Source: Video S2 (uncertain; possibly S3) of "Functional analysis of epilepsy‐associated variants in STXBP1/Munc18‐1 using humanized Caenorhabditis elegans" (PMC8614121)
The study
The authors make a null allele of the worm gene unc-18 with CRISPR/Cas9, put back human STXBP1/Munc18-1 (wild-type or one of eight epilepsy-associated missense variants) as a transgene, and compare the strains by locomotion, pharyngeal recordings, response to the proconvulsant pentylenetetrazol (PTZ), and mRNA and protein levels.

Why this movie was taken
The videos show how worms of individual strains move. By file order this is probably unc-18(ulv12) null worms carrying wild-type human STXBP1, but it could be the standard wild-type strain Bristol N2; another strain, or a PTZ-treated worm, cannot be excluded because the file has no caption or label. It is a single-panel greyscale transmitted-light view of whole worms; no fluorescent marker is shown. Whether the worms are on agar or in liquid is not stated. Frame interval and scale are not given.

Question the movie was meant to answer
How do worms of this strain move, and how does the body posture change over time?

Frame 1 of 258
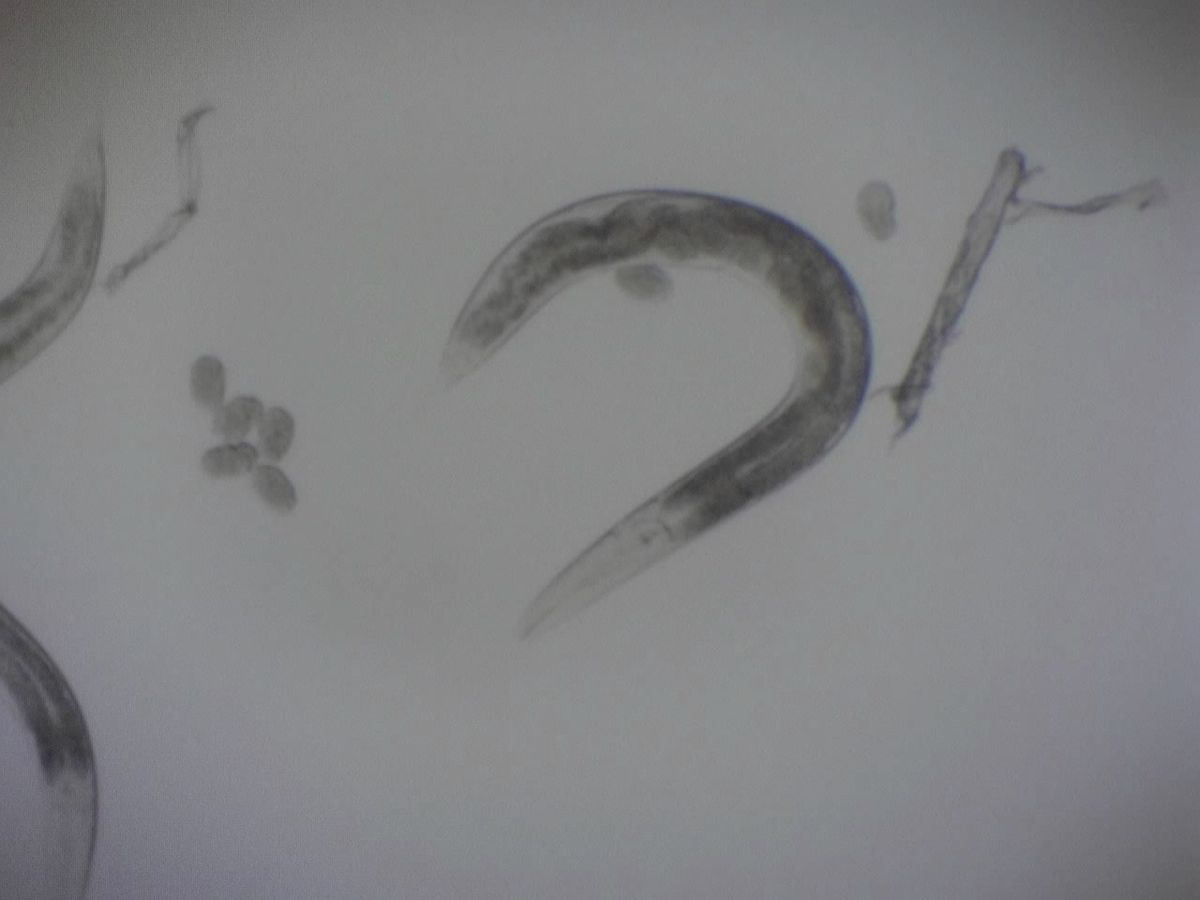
The central animal is an adult hermaphrodite *C. elegans*, held in one deep C-shaped bend. Its pale head contains the pharynx, whose grinder shows as a small dark mark just ahead of the dense, granule-filled intestine; the tail tapers at the other end. Rounded, paler material along the inside of the bend is probably gonad and embryos, making this a ventral bend. Eggs lie nearby, though the frame cannot say which worm laid them.

Body bends normally arise when cholinergic motor neurons contract muscle on one side while GABAergic neurons relax the opposite side, with the alternation travelling along the body. Both neuron classes need UNC-18, which works with syntaxin to assemble the SNARE machinery that fuses transmitter vesicles with the membrane. In other work, worms lacking it are almost paralysed. The experiment asks whether human STXBP1 can take its place, if this is indeed the rescued strain.

At this instant, muscle along the inner side is probably shortened through midbody, while the head and neck are nearly straight. A single broad bend would suit swimming, but also a turn on agar. One posture cannot distinguish active bending from a held pose; the test is whether the curvature reverses or travels.

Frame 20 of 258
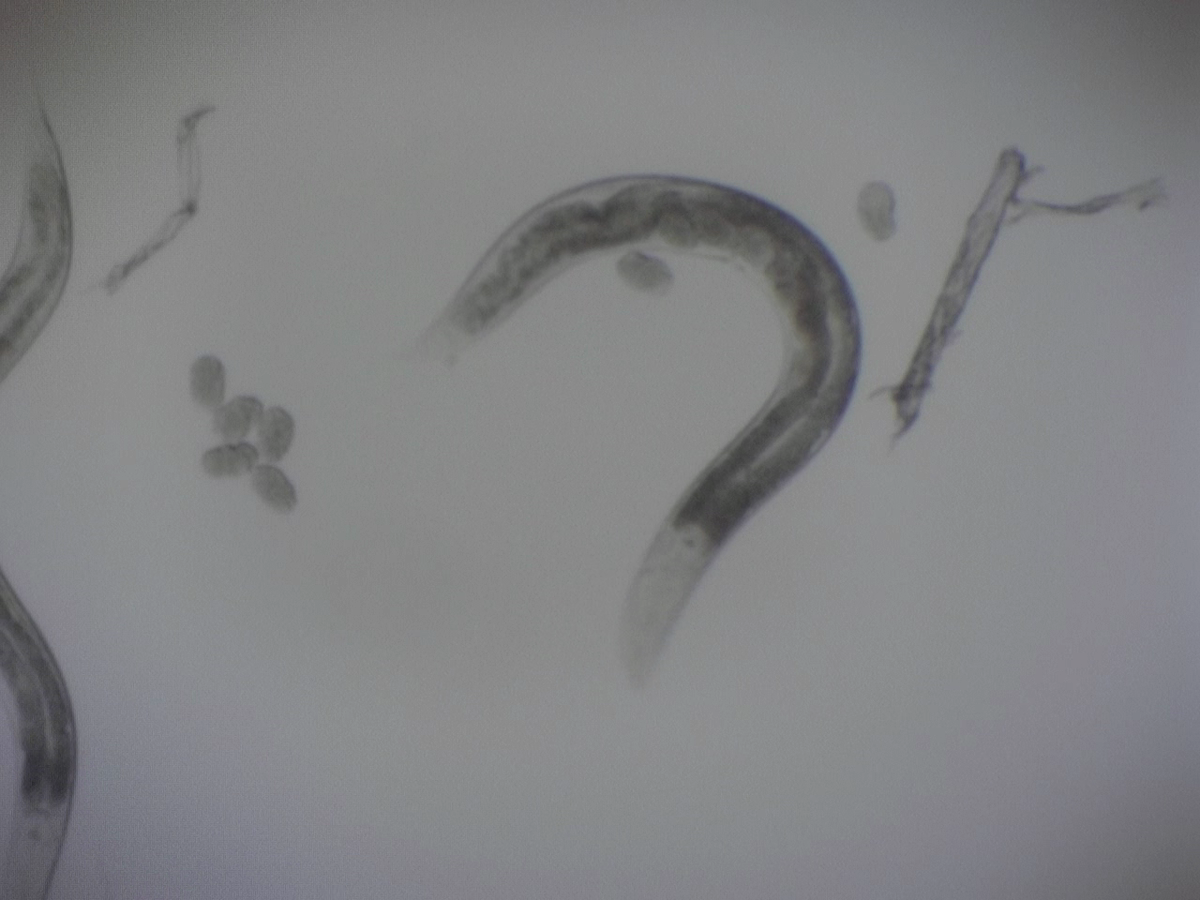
The worm is bobbing and bending its head, while the deep midbody bend persists and opens only slightly. The head flexes a little away from the inside of the C, straightens, then swings further the same way, so the body has a shallow S shape. Around each flexion it also shortens by roughly a fifth, widens and draws the grinder back against the intestine, re-extending in between. The added width makes real shortening likelier than tilt, so dorsal and ventral head muscle are probably contracting together. Rounded embryos lining the inner side support calling the main bend ventral and the head bend dorsal.

Extension and retraction along the head axis is scored as a head bob in other work, where it is a seizure-like response of susceptible strains to PTZ (PMC6200019); nothing in these frames shows whether PTZ is present. Dorsal swings between bobs suggest that head motor neurons still switch muscle sides. The front of the intestine moves tailward by about a quarter of a body width while midbody landmarks stay put, so the front end is contracting rather than the worm backing up. The tail swings outward slightly, with no full wave along the body.

Eggs beside the worm hardly move, so the posture change is not drift. Their stillness and the unreversed midbody bend favour crawling on agar over vigorous swimming, without proving it.

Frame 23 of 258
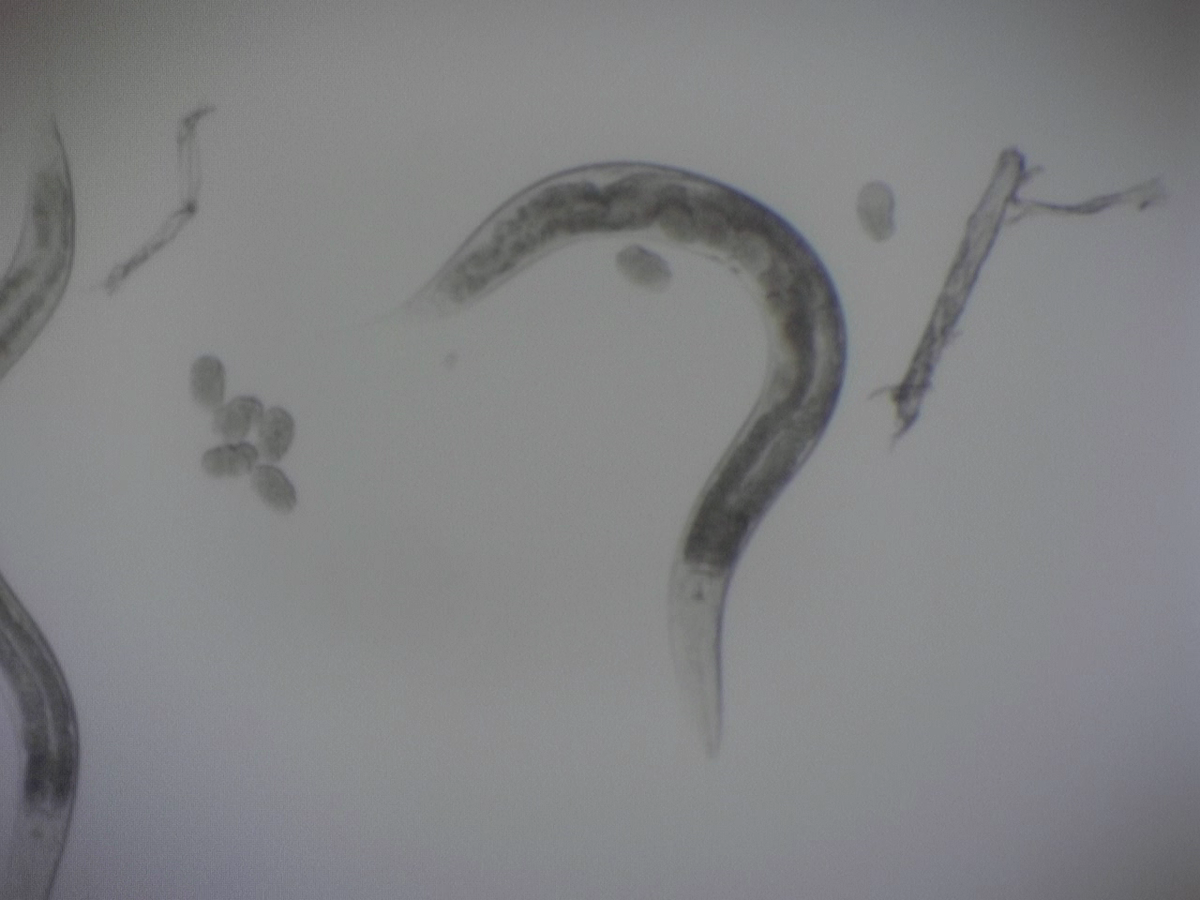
The worm is carrying its dorsal swing back from the head into the neck while re-extending its head and relaxing the main ventral bend. The head tip sweeps outward until it points away from the inside of the C, with a clear dorsal curve around the grinder. As it does so the head lengthens and narrows, ending the last retraction. The tail swings outward too. Both ends move quickly at first and then slow in the last step, as if the head stroke is nearing its limit.

Ventral muscle is probably losing tension as dorsal neck muscle shortens, which needs both acetylcholine and GABA release. This spread beyond the head supports the start of a body bend rather than head searching alone, but midbody curvature has not reversed.

The front of the intestine and the anterior midbody move headward by about a quarter of a body width, whereas landmarks behind midbody barely advance along the body's path; there the bend shifts sideways relative to the stationary eggs. The front half is therefore stretching out, without carrying the rear with it. Such sideways slipping suggests low lateral resistance, so the earlier lean toward crawling on agar now looks weaker; slow swimming in a shallow liquid film, with settled eggs, fits at least as well.

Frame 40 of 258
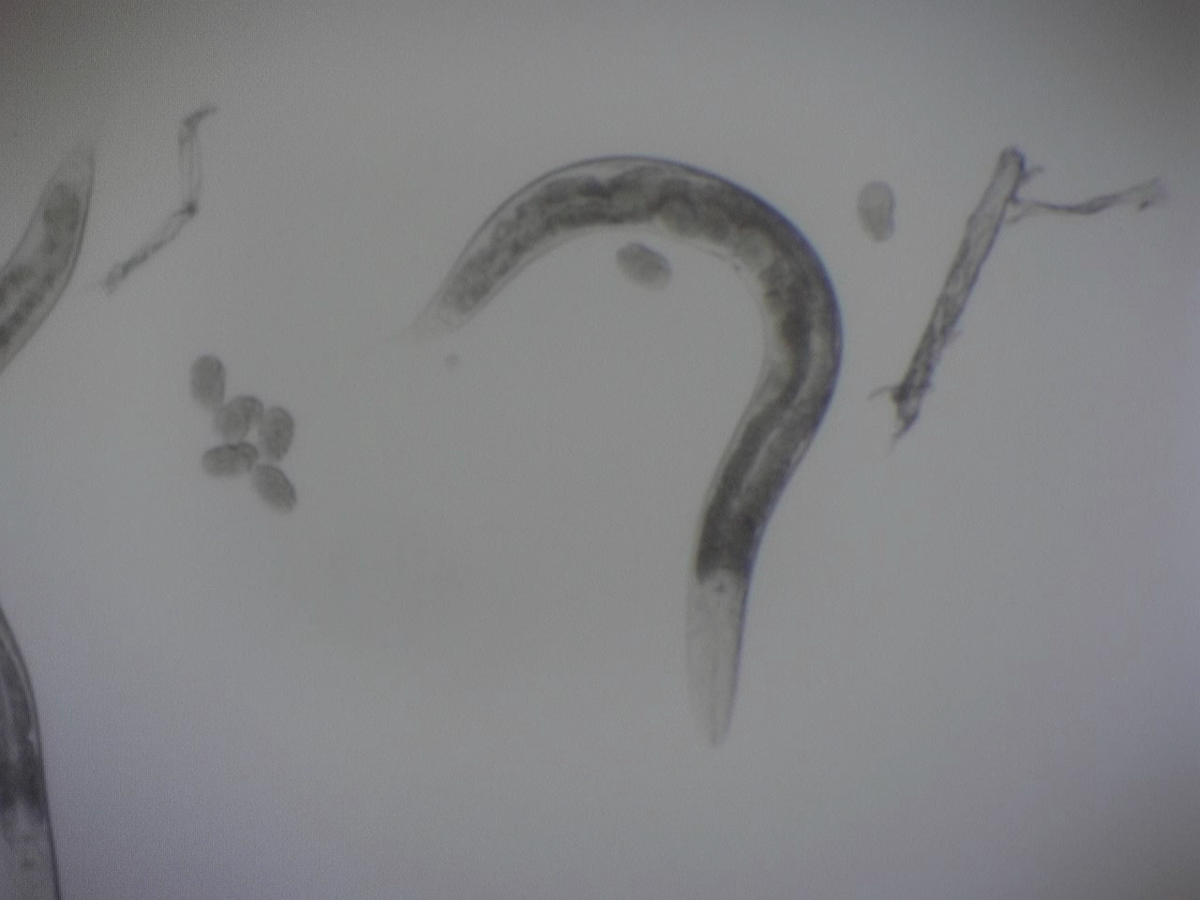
The central worm now reverses its head stroke and bobs its head twice. The head tip leaves the dorsal swing and flexes back toward the inside of the C, then the whole head is carried outward again as the neck shifts dorsally. On the way it extends, retracts by about a sixth, extends and retracts again, widening slightly each time as the grinder nears the intestine. Meanwhile the dorsal curve moves back from the junction of pharynx and intestine by a little more than half a body width, leaving a head that is nearly straight, so a weak wave has travelled a short way. Probably ventral head muscle took over while dorsal neck muscle stayed active; in the retractions both sides probably shorten together.

The deep midbody bend still does not reverse, and the tail curls slightly inward, so posterior ventral muscle probably keeps its tension. That weakens the earlier idea that a full body bend was starting; a bend that fades before midbody fits better.

At the field edge, a neighbour (perhaps one worm with its midbody out of view) flattens its anterior bend while a tail swings outward. Its motion beside stationary eggs argues against passive drift.

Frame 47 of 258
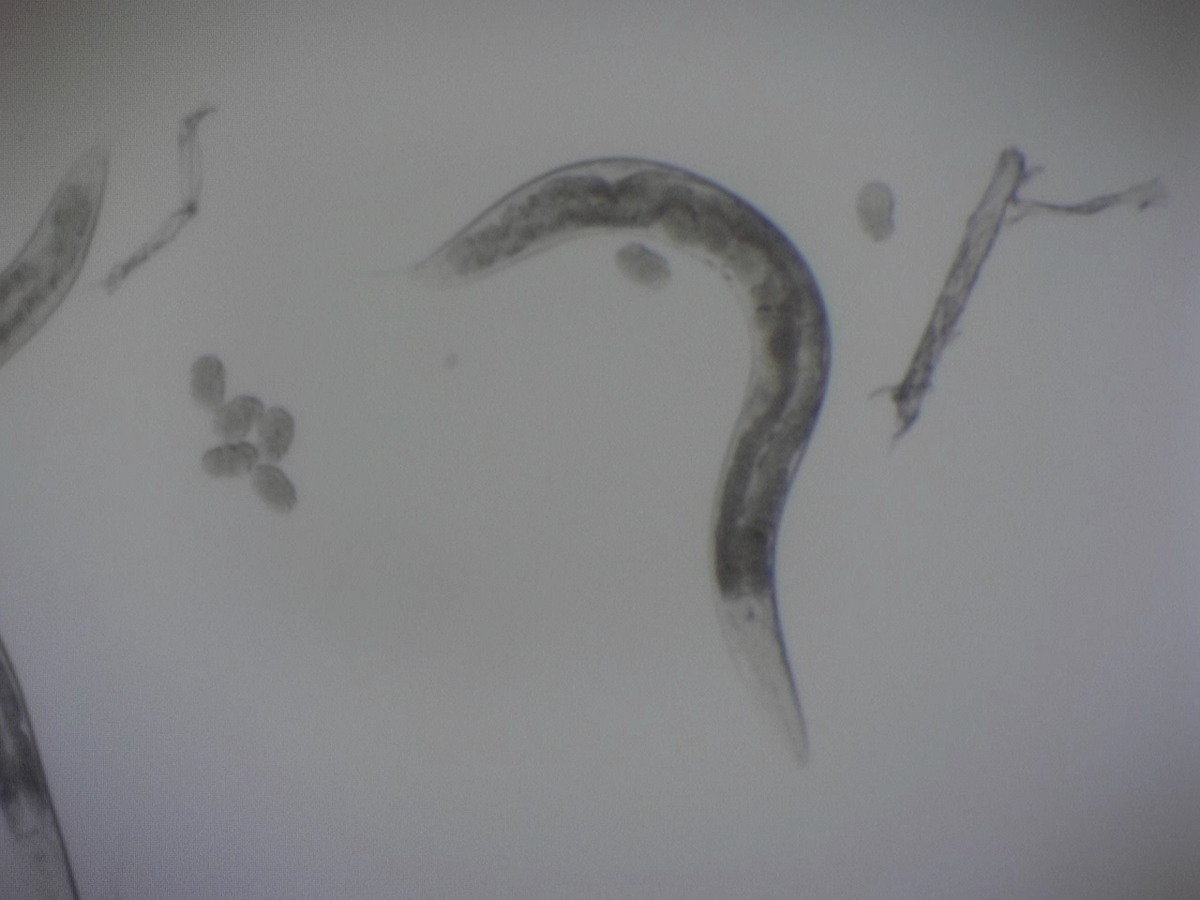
The worm begins a second dorsal head stroke while letting its ventral bend open posteriorly. The head re-extends from its last retraction as its tip swings steadily from nearly straight to well outside the C, deepening the dorsal curve in the neck into a clearer S. Dorsal head and neck muscle is probably shortening again as the ventral side relaxes, so the head circuit keeps alternating.

The tail uncurls outward at the same time, fastest early on, so the posterior ventral tension inferred earlier is now falling. Because midbody still keeps its ventral curvature, a wave travelling back from the head has not caused this; posterior motor neurons may be acting separately, or muscle and cuticle may be recoiling elastically.

As both ends swing out, the midbody shifts slightly inward past still eggs, and landmarks along the whole body also slip headward, on average by about an eighth of a body width. This is a small but real forward step of the worm, not just extension of the front. The sideways recoil again fits low-resistance liquid. The body parts at the field edge also swing, so active movement is not unique to this worm.

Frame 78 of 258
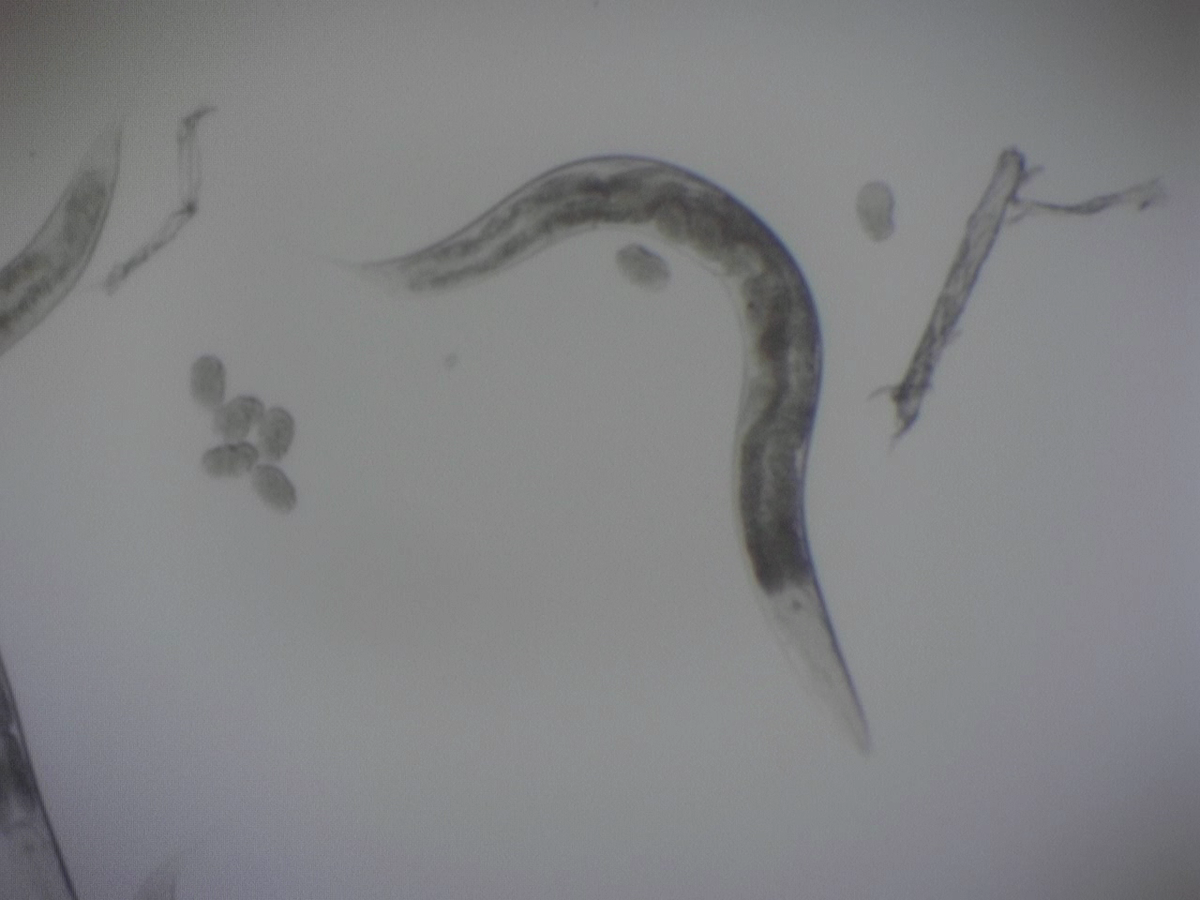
The worm opens its ventral bend from both ends while forming a new dorsal bend in the tail, so the body now alternates dorsal at the neck, ventral at midbody and dorsal at the tail. The head first swings slightly outward, drops back inward as the midbody arch lifts, then sweeps steadily outward beyond its earlier position. The dorsal neck curve hardly deepens in this last sweep; the anterior midbody straightens behind it and carries the head outward, probably as ventral muscle there relaxes.

The tail uncurls during the same sweep, passing straight into a slight dorsal curve. That makes the elastic recoil I suggested earlier less sufficient: posterior dorsal muscle is probably contracting, although drag could contribute. Posterior motor neurons can generate rhythm locally in other work, which could explain a tail bend appearing without a reversal at midbody.

Landmarks inside the worm barely advance past the still eggs, so this rebending yields almost no propulsion. At the field edge, a neighbour's tail extends and another pale tip enters.

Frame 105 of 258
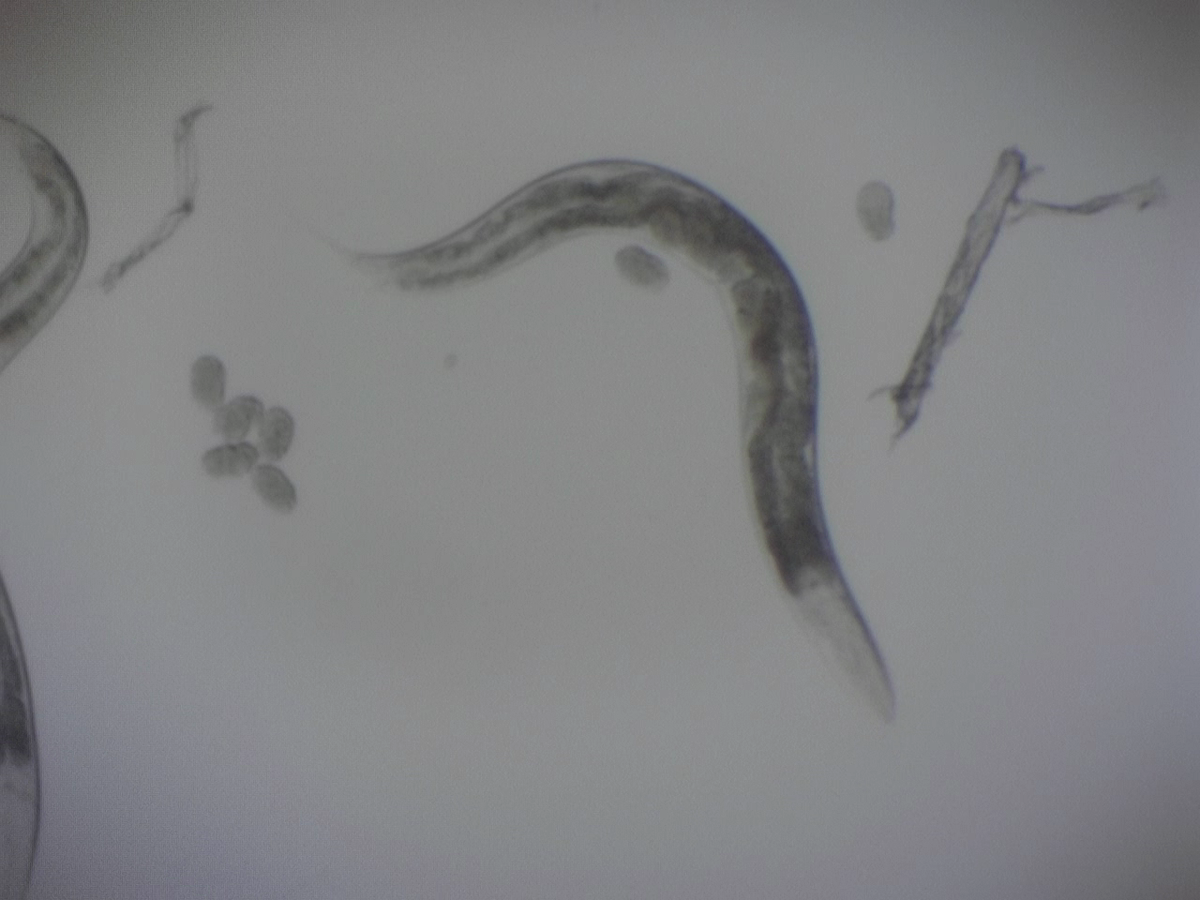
The worm keeps bobbing its head on a nearly fixed body posture, so its motor activity stays largely at the anterior end. The head swings outward, retracts, extends and retracts again, ending short with its tip turned slightly ventrally ahead of the persistent dorsal neck curve. In the strongest retraction it loses about an eighth of its length and gains about a fifth in width, while the front of the intestine closes around the bulb that holds the grinder. A head tilting out of focus would look shorter but hardly this much wider; a fluid-filled tube shortened by its longitudinal muscles does exactly this. Probably dorsal and ventral head muscles contract together, instead of taking turns, which is how a head bob would arise.

The anterior body straightens a little more and the tail bends further dorsally, but the ventral midbody bend neither reverses nor travels, and internal landmarks barely advance. A bobbing head on an almost still rear resembles the seizure-like state described for PTZ-treated GABA-receptor mutants (PMC6200019), though searching by the head cannot be excluded.

By contrast, the neighbour whose tail pointed into the field bends it into a deep hook, mostly in a burst midway through. If it is the same strain, strong posterior bending is possible, so the central worm's still rear need not be a fixed motor defect.

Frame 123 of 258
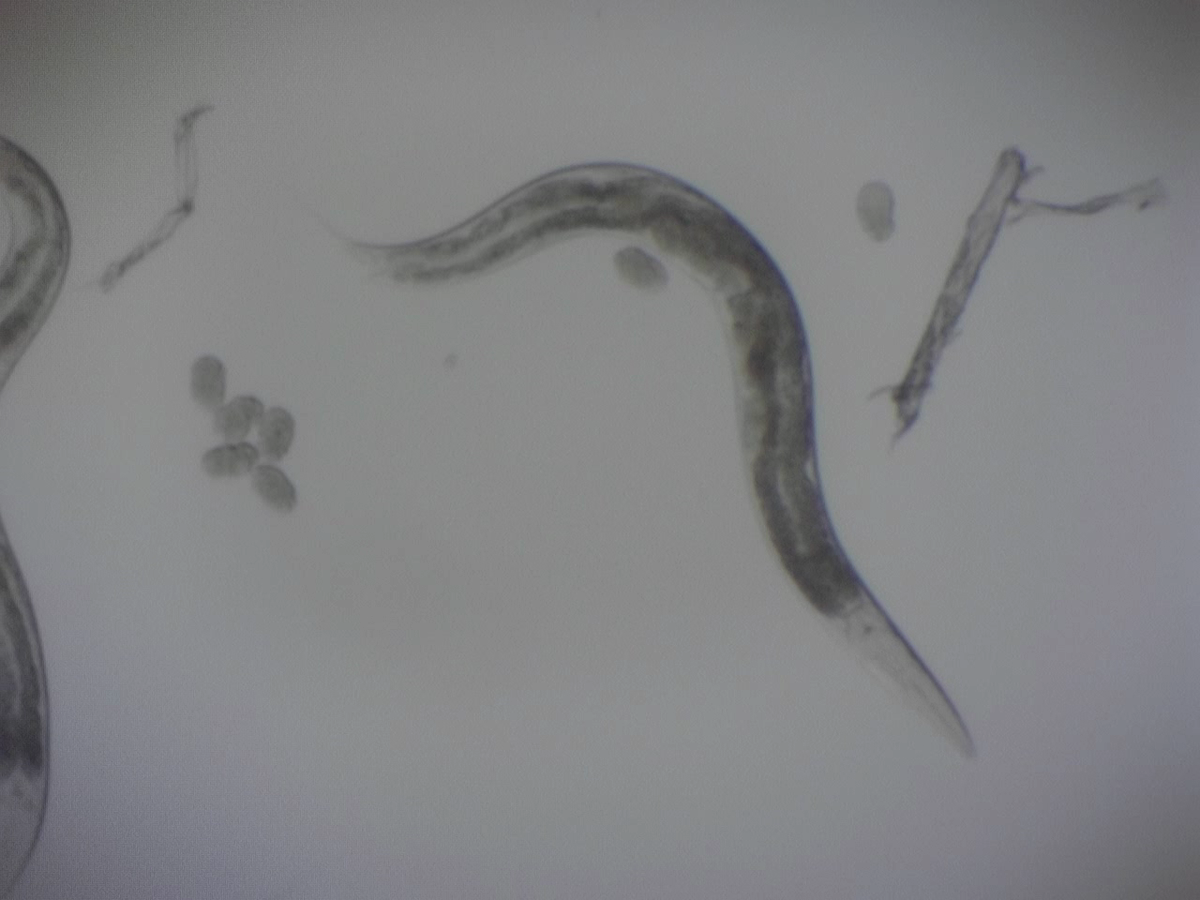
The worm re-extends its head into another dorsal stroke, this time with a sharper bend through the neck just behind the pharynx. The stroke is fast at first, then the head checks in a brief small retraction, drops back slightly and swings partly out again. Probably head and neck motor neurons are driving dorsal muscle in pulses, so transmitter release still supports rapid switching.

The pale head grows longer by about an eighth and clearly narrower, and the grinder moves away from the intestine. Lengthening with narrowing is what release of a contraction should give, since the head keeps its volume.

The front of the intestine moves headward by about a third of a body width, landmarks at midbody by much less, and the posterior body not at all. The front half is therefore stretching forward while the rear stays anchored. The ventral midbody bend and dorsal tail bend persist, but by the end the dorsal curve has begun to shift from the neck into the anterior midbody, an early sign of backward spread.

At the field edge, the neighbour's two visible parts move closer together as its curves shift, strengthening the view that they belong to one bending worm.

